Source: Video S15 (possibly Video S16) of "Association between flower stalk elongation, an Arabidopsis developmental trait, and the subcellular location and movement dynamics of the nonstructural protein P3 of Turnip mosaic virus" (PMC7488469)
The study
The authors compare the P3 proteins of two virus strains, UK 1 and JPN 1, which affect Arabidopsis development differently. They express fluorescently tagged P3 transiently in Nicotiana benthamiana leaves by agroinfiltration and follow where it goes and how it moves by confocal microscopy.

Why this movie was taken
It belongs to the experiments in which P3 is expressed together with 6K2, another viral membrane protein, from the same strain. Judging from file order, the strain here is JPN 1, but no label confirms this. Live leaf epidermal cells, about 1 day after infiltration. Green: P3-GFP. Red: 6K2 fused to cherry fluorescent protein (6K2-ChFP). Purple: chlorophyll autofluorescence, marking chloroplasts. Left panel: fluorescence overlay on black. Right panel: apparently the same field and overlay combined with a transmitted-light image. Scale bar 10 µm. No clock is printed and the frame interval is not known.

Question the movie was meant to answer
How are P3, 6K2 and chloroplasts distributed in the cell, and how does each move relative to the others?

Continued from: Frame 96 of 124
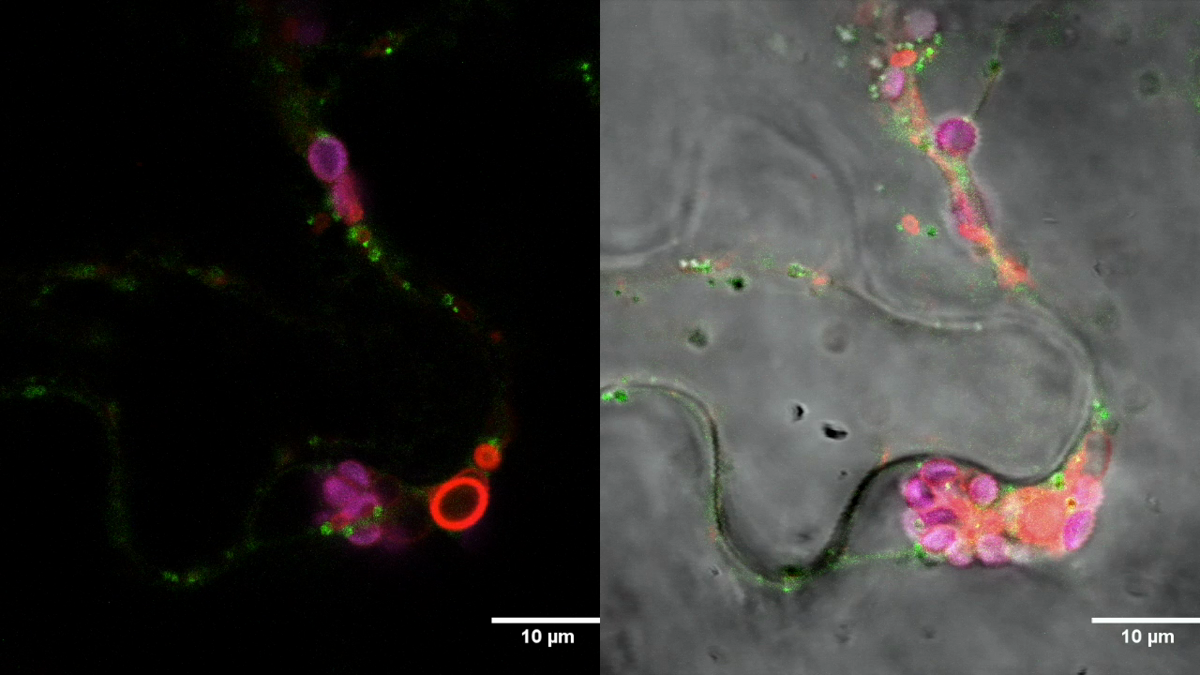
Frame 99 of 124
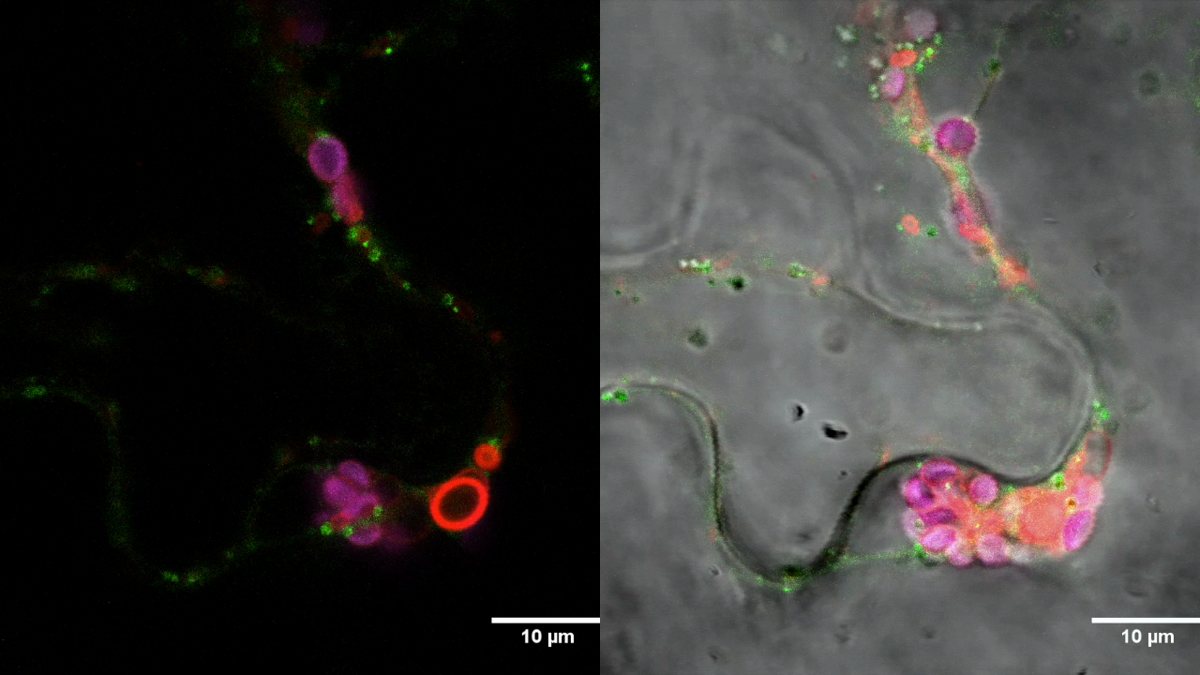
Neither viral protein nor the chloroplasts visibly change position here. P3 ringlets remain strung along the thread behind the chloroplast-associated 6K2 rod, P3 granules still lie among the lower chloroplasts of the cluster, and the oval main 6K2 ring keeps touching its smaller neighbour. In the transmitted-light panel, which still shows the earlier scan, the crowded 6K2 cluster and the P3 bodies just beyond its neck are equally fixed.

Even small P3 granules and the faint texture of the signal look the same throughout, so both panels are repeating one image each. This stillness therefore cannot show that streaming has stopped, that P3 carriers have paused, or that P3 has docked stably on the 6K2 rod. Whether P3 and 6K2 share a tether there remains open until new images show them moving together or apart.

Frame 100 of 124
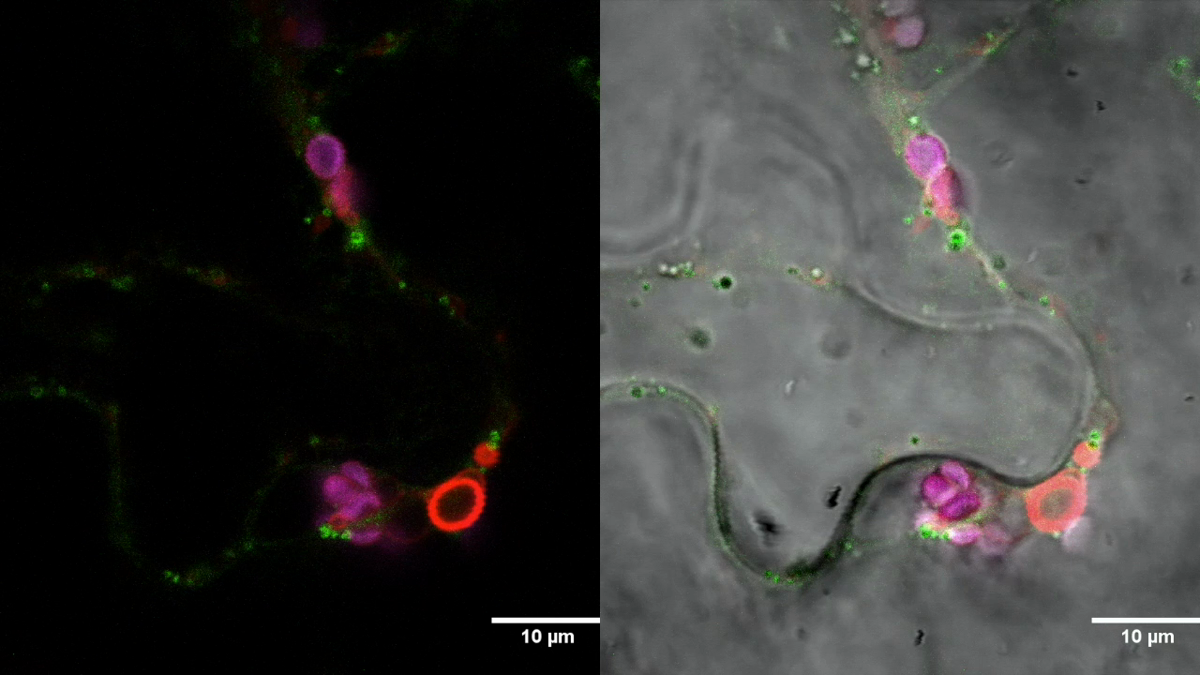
P3 bodies rearrange around 6K2 membranes that stay nearly fixed, so the two still mostly behave as separate compartments that touch. At the strand, the loose row of P3 ringlets thins, leaving one bright body against the chloroplast-associated 6K2 rod and a few small ones spaced along the thread. The others may have clustered there, moved on or left focus. A P3 pair now sits on the outer end of the smaller 6K2 ring, slightly overlapping its edge. Among the lower chloroplasts, P3 granules gather to one side while the chloroplasts hold position. Both 6K2 rings stay in contact, shifting by well under 1 µm. Repeated P3 contact with 6K2 would fit transient docking, but also shared actin tracks in crowded cytoplasm.

The transmitted-light panel now matches the fluorescence panel again, because the misplaced earlier scan has ended, so the sudden loss there of the crowded 6K2 body and chloroplasts is not a cellular event.

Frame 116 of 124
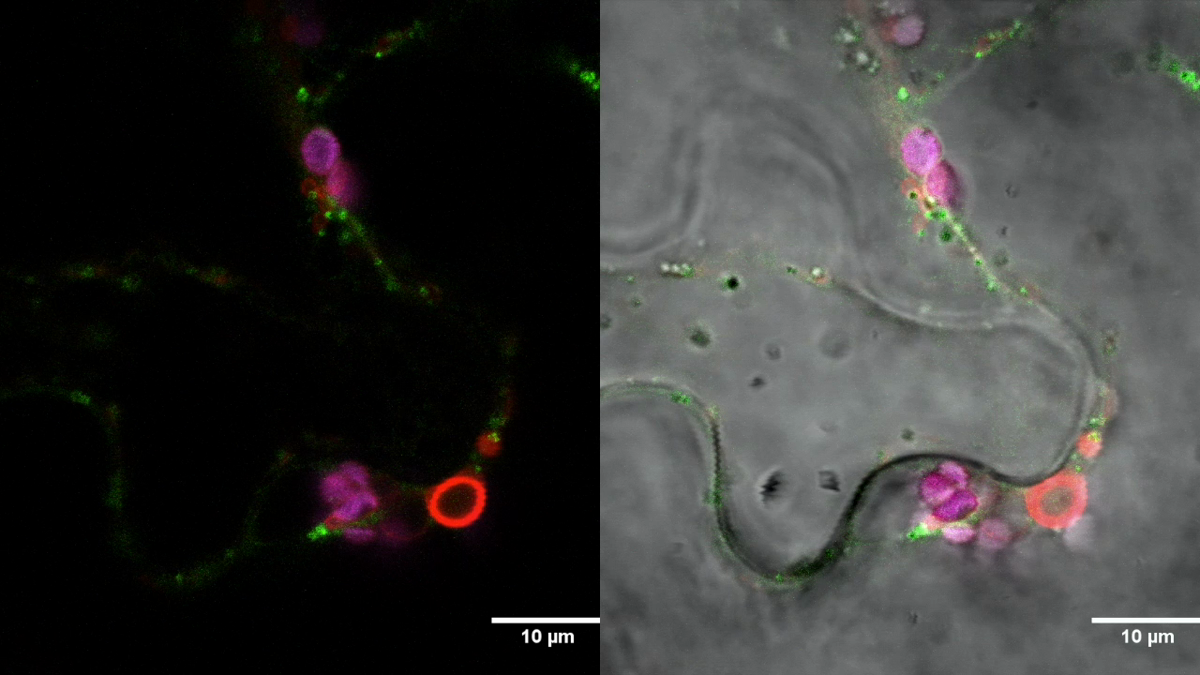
A P3 body keeps company with the smaller 6K2 ring while P3 elsewhere moves on. In every scan here at least one P3 body touches or overlies this ring: at its outer edge, once over its centre, then at the outer edge again, as the ring shifts just under 1 µm away from the main one. That fits a P3 body circling or docked on the ring, or one stacked above it in depth. A second, dimmer P3 body stays just beyond. Another P3 body appears about 5 µm farther around the lobe and then dims; it may have left this group, or arrived or come into focus separately. The main ring stays near its chloroplasts and keeps its shape.

At the strand, the bright P3 body resolves into several bodies, then a row along a straighter thread, as expected for carriers following actin or ER under tension. The 6K2 rod fades over its chloroplast, through rearrangement or a focal shift. The small 6K2 ring that had sat apart now adjoins another small 6K2 piece along the chloroplast's flank, with P3 spots around both. P3 also brightens in more distant cytoplasm, through arrival or a focus change.

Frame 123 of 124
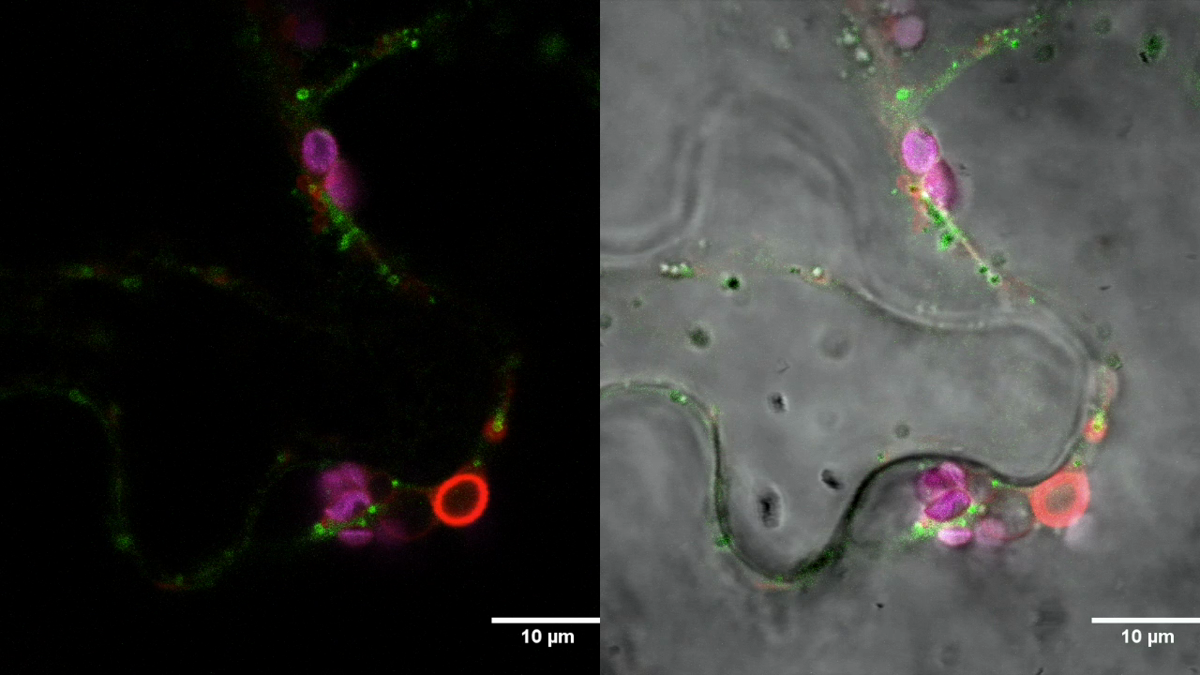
The smaller 6K2 ring and the P3 body on its outer edge move on together, the first shift in which the two stay in contact over more than 1 µm beside the cluster. The ring travels about 1.5 µm around the lobe and the bright P3 body about 1.2 µm the same way, ending more deeply overlapped, while a dimmer P3 body ahead moves less. A physical attachment, a shared membrane or carriage by the same cytoplasmic flow could each explain this; stacking in depth could explain the overlap. The main 6K2 ring shifts by less than 1 µm, so the gap between the rings widens, with a P3 granule left in it: the two compartments are separable, not rigidly joined.

P3 granules spread among the cluster's lower chloroplasts, and one appears on the fine strand toward the main ring, bordering the thinly 6K2-outlined compartment. On the thread at the other chloroplasts, P3 gathers near the chloroplast and in a pair at the far end, exposing faint 6K2 between them, which supports a shared tether or track. In the distant cytoplasm, one P3 patch fades while another branch gains beads, through traffic or refocusing.

The last images nearly repeat. Overall, P3 moves more often than 6K2 or chloroplasts, with some contacts that last and no proven fusion.

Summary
In these leaf epidermal cells, a thin cytoplasmic layer carries P3 bodies past larger 6K2 membranes and chloroplasts, probably along actin and ER. At frame 1, 6K2 forms a crowded cluster among chloroplasts and a separate long strand, while P3 sits in small bodies nearby. Between frames 31 and 61, what is most simply one P3 body leaves the cluster and travels more than 10 µm around the wall lobe without 6K2. By frame 61, the main 6K2 body appears as a hollow ring and the globules fade; chlorophyll in the cluster fades too, so much of this is probably a change of depth. From frame 61, the main ring moves by about 2 µm; by frame 86, the strand's terminal rings have retracted with P3 against them, but by frame 95 most of that P3 stays behind. By frame 123, the smaller 6K2 ring has moved about 1.5 µm away from the main ring, with a P3 body keeping to its outer edge. The 124 frames hold only about 30 scans, each repeated, at an unknown interval, so speeds and pauses cannot be measured. At frames 96-99, the transmitted-light panel repeats the scan of frames 31-35.

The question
The movie answers this partly. P3 occupies small bodies along cortical cytoplasm and strands; 6K2 forms larger rings, rods and chloroplast-associated membrane; chloroplasts cluster beside 6K2 (frames 1, 48, 86). P3 moves most often and farthest, mostly independently of 6K2 (frames 31-61). 6K2 moves less, mainly by short shifts, retraction and deformation (frames 61-95, 116-123). It is not fixed, though: in another movie of this paper showing apparently the same cell, a ring like the main one travels about 18 µm along the wall. Chloroplasts mostly hold position, with small shifts and turns. Some P3-6K2 contacts separate (frames 48-61, 86-95), but others last: one P3 spot stays about 1 µm from the centre of a small isolated 6K2 ring in every scan from frame 1 to frame 96, and another stays with the smaller ring as it shifts (frames 100-123). One focal plane cannot establish binding or fusion, and without a motor or actin test the transport mechanism is inferred.

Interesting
1. The main 6K2 compartment, about 5-6 µm wide, has a labelled rim, a dim interior and no chlorophyll. It may be a giant vesicle or rearranged ER, perhaps caused by overexpression. I am fairly sure it is hollow in this section, but unsure of its identity. Z-stacks, ER, tonoplast and nuclear markers, electron microscopy and lower expression would test this.

2. A thin thread links the strand's 6K2 rings to the chloroplast-associated rod while they separate and retract, and P3 later lines it. It could be a membrane tether under tension. Confidence is moderate for a physical link, low for continuous membrane. Photobleaching, an ER marker, and latrunculin or myosin inhibition would separate tethering from shared actin tracks.

3. P3 ringlets, about 1 µm or less, meet 6K2 rings repeatedly; some leave, while a few stay paired through many scans. They may be Golgi stacks or ER exit sites, some held at 6K2 membranes. The encounters and the lasting pairs are clear; specific binding is uncertain. Golgi and exit-site markers, fast 3D imaging, FRET and a P3-free Golgi control would test whether P3 promotes contact.

